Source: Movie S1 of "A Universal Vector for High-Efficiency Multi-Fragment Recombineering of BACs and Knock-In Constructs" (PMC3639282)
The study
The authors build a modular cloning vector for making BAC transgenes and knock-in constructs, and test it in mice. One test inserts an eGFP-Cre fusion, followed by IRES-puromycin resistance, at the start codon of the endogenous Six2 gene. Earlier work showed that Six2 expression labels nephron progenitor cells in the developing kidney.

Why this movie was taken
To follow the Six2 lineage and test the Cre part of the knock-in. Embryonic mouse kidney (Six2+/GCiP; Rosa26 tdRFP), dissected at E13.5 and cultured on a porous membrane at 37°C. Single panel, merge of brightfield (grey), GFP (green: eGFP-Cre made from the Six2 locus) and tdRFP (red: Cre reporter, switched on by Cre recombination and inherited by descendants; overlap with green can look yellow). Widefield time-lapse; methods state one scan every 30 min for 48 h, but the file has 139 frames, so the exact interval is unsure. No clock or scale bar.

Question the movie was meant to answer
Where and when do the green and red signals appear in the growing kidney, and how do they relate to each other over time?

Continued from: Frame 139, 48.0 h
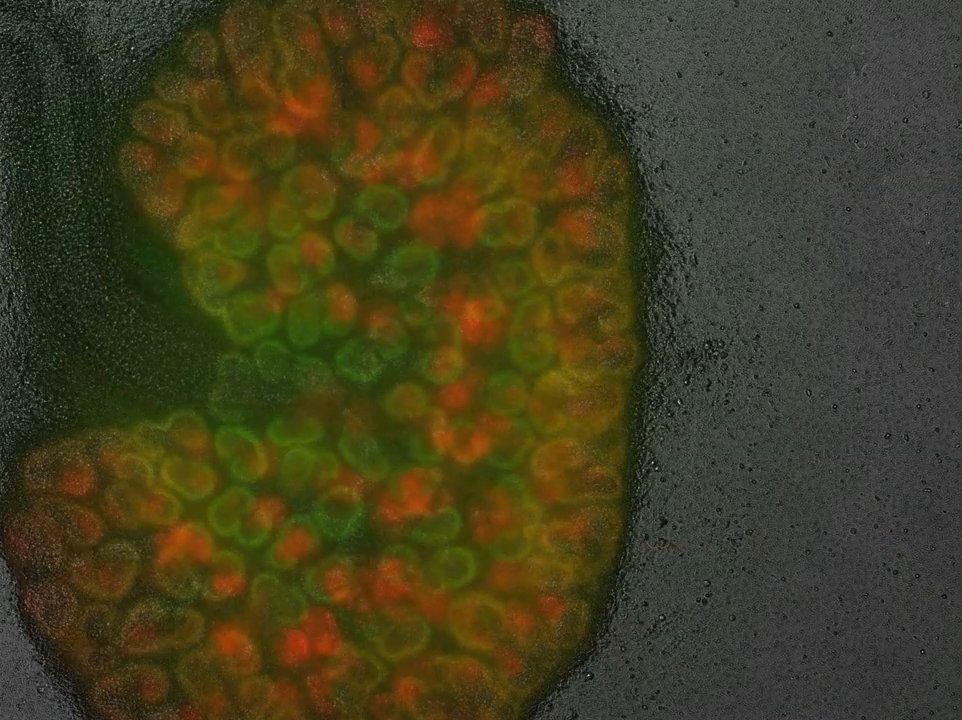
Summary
In the developing kidney, Six2-expressing caps sit around ureteric bud tips, renewing themselves while some cells commit to nephrons. Here eGFP-Cre reports recent Six2-locus activity and tdRFP permanently marks recombined cells and their progeny. At 0.0 h the labelled kidney already had a cortical progenitor rim around tdRFP-rich clusters. Through 16 h it flattened outward, led by an unlabelled, probably stromal or capsular margin, and the rim resolved into separate cap-like units. By 21.6 h, many interior units had an eGFP-Cre shell beside an off-centre tdRFP-rich body. From about 23 h, compact tdRFP bodies, probably early nephrons, emerged in peripheral lobes, with more by 35.1 h and on to 48.0 h; local tdRFP peaks nearly doubled between 10 and 35 h (about 85 to 154). Beside the hilum, one eGFP-Cre shell pinched and became two between 28.9 and 35.1 h, as expected if its bud tip branched. Other units also resolved into smaller lobules, although the bud was unlabelled and thinning could have exposed some of them. After about 28 h the convex border nearly stalled while hilum-side lobes kept advancing. The labelled area at least tripled by 48.0 h, with both poles leaving the field. eGFP-Cre-bearing caps persisted to the end.

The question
The movie answers this partly. Where is fairly clear: eGFP-Cre outlines caps at the cortex and around interior units, while tdRFP overlaps many caps and is strongest in bodies inside or beside them (21.6, 35.1 and 48.0 h). Both signals are present at 0.0 h, so their first onset was missed. Later, tdRFP bodies become more numerous and distinct while eGFP-Cre shells persist, supporting working Cre and a progenitor-to-descendant relationship. Whole-field GFP and tdRFP brightness jump together, clearly at 6.3 h, so raw brightness cannot time Six2 shutdown. Local contrast is more informative: from 33 to 48 h, eGFP-Cre at tdRFP bodies fell from about 0.46 to 0.33 of cap-outline strength while their tdRFP stayed level, and bodies losing it outnumbered those gaining it more than two to one, unlike random sites in the tissue. That fits descendants leaving the Six2 state, but no cell was followed through it, and widefield blur prevents proving co-expression within single cells.

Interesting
1. Caps near the hilum and centre keep eGFP-Cre with little tdRFP, even at 48.0 h, while convex caps show both. The tdRFP signal itself is weak there, so GFP-channel background is not simply masking it. Cre may act less completely in these progenitors, or convex marked tissue may be stacked more thickly. The pattern is fairly certain, its cause uncertain. Confocal imaging with Six2 and RFP antibodies, plus recombination assays on sorted cells, would distinguish these.

2. Hilum-side lobes keep advancing after the convex border nearly stalls (35.1 to 48.0 h). Adhesion, stromal migration or proliferation may differ around the margin. The asymmetry is certain, though possibly peculiar to this explant. Replicates, EdU labelling and stromal tracking with Foxd1-lineage labelling would test this.

3. tdRFP-rich bodies often sit against one side of a persisting cap, suggesting local commitment that spares remaining progenitors. Confidence is moderate, since overlapping depths could mimic it. In other work, some cells that had switched on the commitment marker Wnt4 migrated back into the cap (PMC6363379), so position alone does not prove final fate. Confocal imaging with a labelled bud and Lef1, Pax8 and Jag1 staining could establish nephron identity and position; sparse clonal labelling would test descent.

